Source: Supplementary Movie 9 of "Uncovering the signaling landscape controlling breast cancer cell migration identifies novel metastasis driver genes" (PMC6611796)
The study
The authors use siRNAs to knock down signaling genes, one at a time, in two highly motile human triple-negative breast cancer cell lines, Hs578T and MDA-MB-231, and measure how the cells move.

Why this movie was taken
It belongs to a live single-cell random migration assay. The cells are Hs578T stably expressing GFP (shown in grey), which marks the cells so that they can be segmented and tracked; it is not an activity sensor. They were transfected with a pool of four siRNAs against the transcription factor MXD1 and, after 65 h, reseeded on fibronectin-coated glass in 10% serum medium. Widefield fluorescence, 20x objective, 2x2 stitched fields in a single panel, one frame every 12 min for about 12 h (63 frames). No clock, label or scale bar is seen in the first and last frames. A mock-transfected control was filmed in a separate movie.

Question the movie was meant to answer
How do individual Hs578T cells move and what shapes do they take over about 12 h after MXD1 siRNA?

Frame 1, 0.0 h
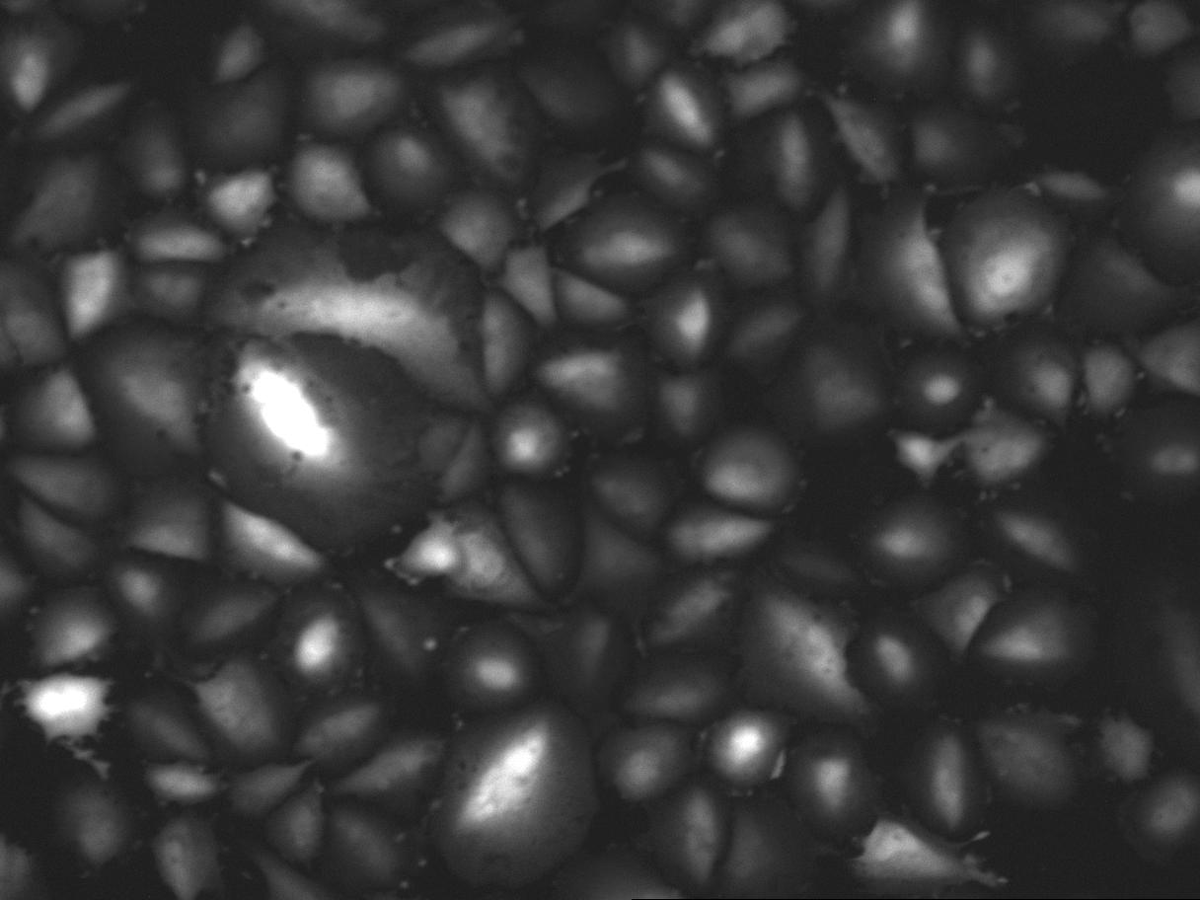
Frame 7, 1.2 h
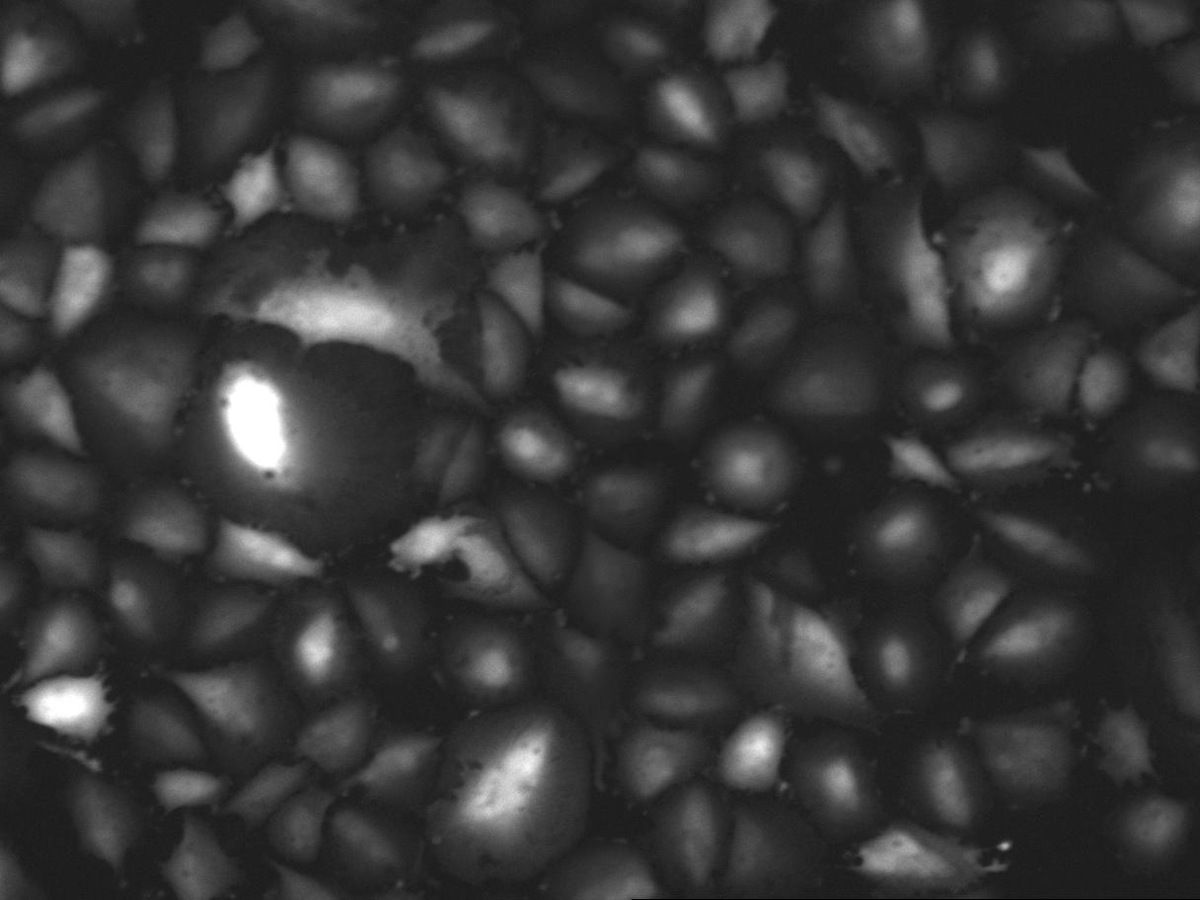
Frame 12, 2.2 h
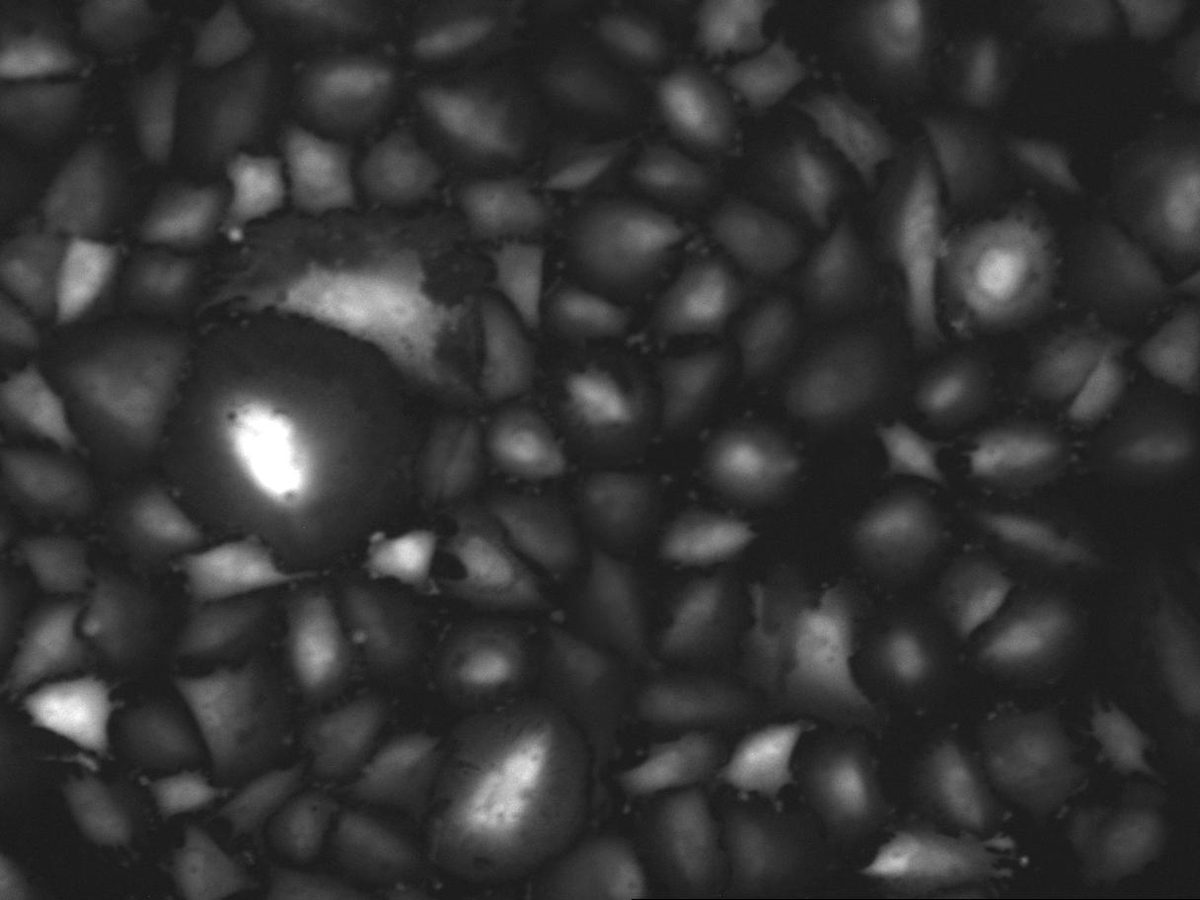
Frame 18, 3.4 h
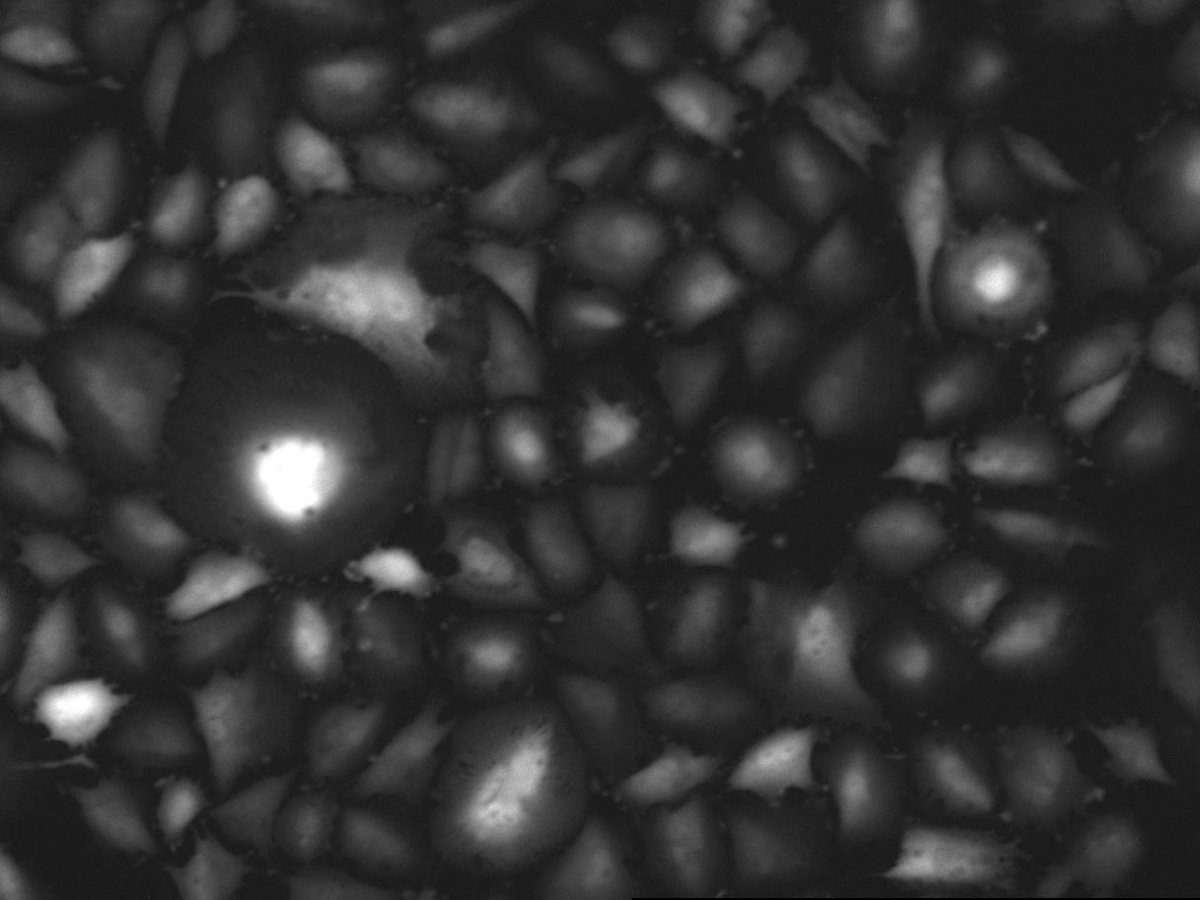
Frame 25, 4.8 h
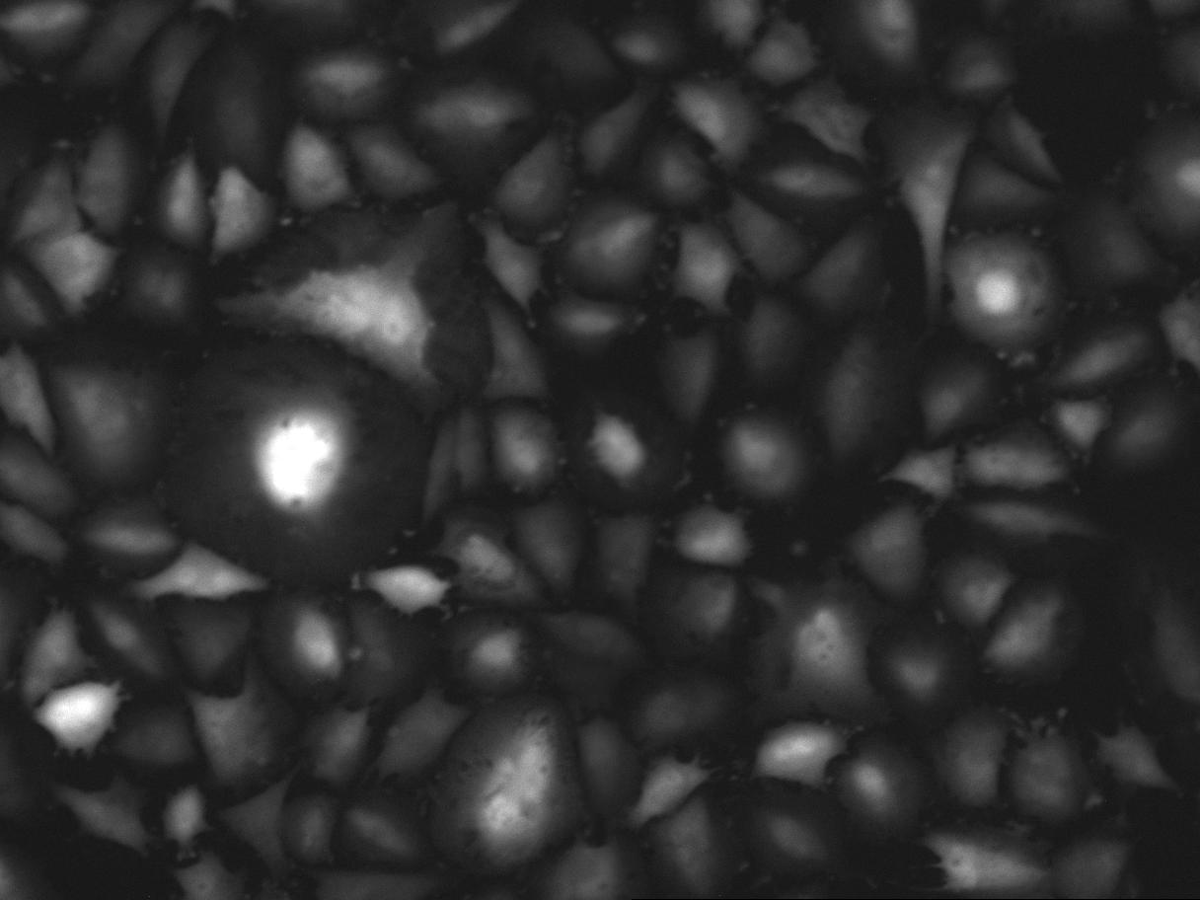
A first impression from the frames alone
Edges stay active but cells do not travel: protrusion is uncoupled from translocation. Cells keep forming and withdrawing lamellae, points and tails, yet most keep the same neighbours for 12 h. The notes put typical 6 h displacement at about 0.4 cell diameter, against about 1.5 in the mock movie at similar cell number. Actin protrusion and contraction clearly work, so the missing step is probably stable polarity or coordinated rear release rather than force generation. How loss of a MAX-binding transcriptional repressor would do this is not explained by the background. There is one movie per condition.

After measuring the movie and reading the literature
Slow cells whose edges have slowed down too
In the one movie of Hs578T breast cancer cells after MXD1 knockdown, cells change shape while travelling little, but their outlines are little more than half as active as in the control movie, so the idea that edges stay fully active without moving the cell is not supported.

What cannot be tested comes first: there is one siMXD1 Hs578T movie, no single siRNA, no rescue and no adhesion or polarity marker. The cause of slowing, and its specificity to MXD1, stay open.

A cell can fail to travel because its edges are less active, or because active edges fail to pull the body along. The first reader chose the second. The slow travel is there: median 6 h displacement is 28 px (0.5 diameter) against 100 px (1.9) in mock, and the safer short-lag ratios are 0.29-0.33. Of neighbour pairs still tracked, 70% are kept at 6 h and 58% at 10 h.

Edges do move, but not as in mock. Shape change after aligning each cell on its centroid is 0.52-0.58 of mock, and 203 of 227 tracks lie below the mock median. The siMXD1 movie is about three times brighter, so I dimmed it to mock level and repeated everything: 191 of 217 remain below.

The critical test is at matched displacement, where uncoupling predicts more shape change than in mock. It is lower: 2.51 against 4.01 px in the 0-10 px bin and 3.37 against 4.27 in the 10-20 px bin, both with bootstrap intervals below zero. In the 20-30 px bin the difference cannot be told from zero. siITGB1 and siPRPF4B behave alike.

Several results go against a simple proportional slowing. Travel falls more (to 0.3) than shape change (to 0.55), though that holds in all three slow knockdowns. Subtracting the full mock noise floor, an upper limit, would reverse one or more bins. Shape asymmetry steers the next hour's travel less (0.165) than in siITGB1 (0.419) or siPRPF4B (0.309), and heading persistence is below mock (0.27 against 0.40). But mock steers no better (0.181), and asymmetry in siMXD1 lasts longer than in mock. Crowding may contribute: coverage is higher than in mock even after equalising brightness (63% against 54%), although spacing hardly matters within the movie.

The paper already plots the slowing in Fig. 3. Fig. 4d lists MXD1 in a cluster with larger cells and mostly fewer spikes in fixed cells, which agrees with reduced protrusion, though MXD1's own row cannot be read. The nearest opened paper is this source; only the live outline measurement is added. The slow travel is real and reported; edge activity persists but is reduced; specific uncoupling is not supported by these movies.

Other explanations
1. Lack of stable polarity (first reader), about 15%. For: heading persistence over consecutive hours 0.27 versus 0.40 in mock; cosine between body-to-outline offset and next-hour travel 0.165, below siITGB1 0.419 and siPRPF4B 0.309. Against: fast mock is equally low (0.181); shape asymmetry lasts longer than in mock (0.68 versus 0.42); siPRPF4B has the same persistence (0.27). No polarity marker.

2. Failed rear release, about 5%. Front and rear were not separated and there is no adhesion marker: untested.

3. Crowding as a contributor, about 25% (can co-exist). For: siMXD1 coverage 86% versus 54% in mock, still 63% after equalising brightness. Against: equal cell counts; displacement inside siMXD1 hardly varies with spacing (10.1, 8.8, 8.1, 7.9, 10.0 px, tight to loose); siPRPF4B is slow at 22% coverage.

4. Tracking or display artefact for slow travel, under 5%: the same code finds fast cells in both mocks, and the dimmed siMXD1 movie is still slow (9.5 px per h).

5. Well, plate or off-target differences: one pooled-siRNA movie cannot exclude them. The paper lists MXD1 among hits validated with single siRNAs.

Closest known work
PMC6611796 (opened; source, nearest): same slowing after siMXD1 in Hs578T, MXD1 in a cluster of larger cells with mostly fewer spikes (fixed), and a general statement that shape and motility are separable. Left as new: only the live outline measurement (about 0.55 of mock), a small addition.
PMC3414788 (opened, passages): protrusion and adhesion in slow versus fast MTLn3 cells; waves of protrusion tended to accompany fast migration. Same relation of edge behaviour to speed; differs in cell, EGF stimulus, no MXD1.
PMC7476821 (opened, passages): in ovarian cancer MXD1 acts downstream of a lncRNA that suppresses migration, the opposite direction; no edge dynamics.
PMC5342496 (not opened, search opening only): MXD1 in the nucleolus; no migration in the part seen.

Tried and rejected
- Image decorrelation by lag: confounded by brightness and jitter, not used.
- Mock accumulated about 98 px of common-mode shift, which was subtracted; if real motion, this only lowers mock travel.
- Brightness as the cause of lower shape change: rejected by the dimming test, although it did not reproduce mock's compression noise or focus.
- Density within movies: no gradient.
- Swapped cell line: appearance did not allow a decision, not claimed.
- Tracking run of a check printed nothing and was repeated in parts.
- Not run: separate front and rear edge velocity; thin-lamella edge, unreliable in the crowded field.

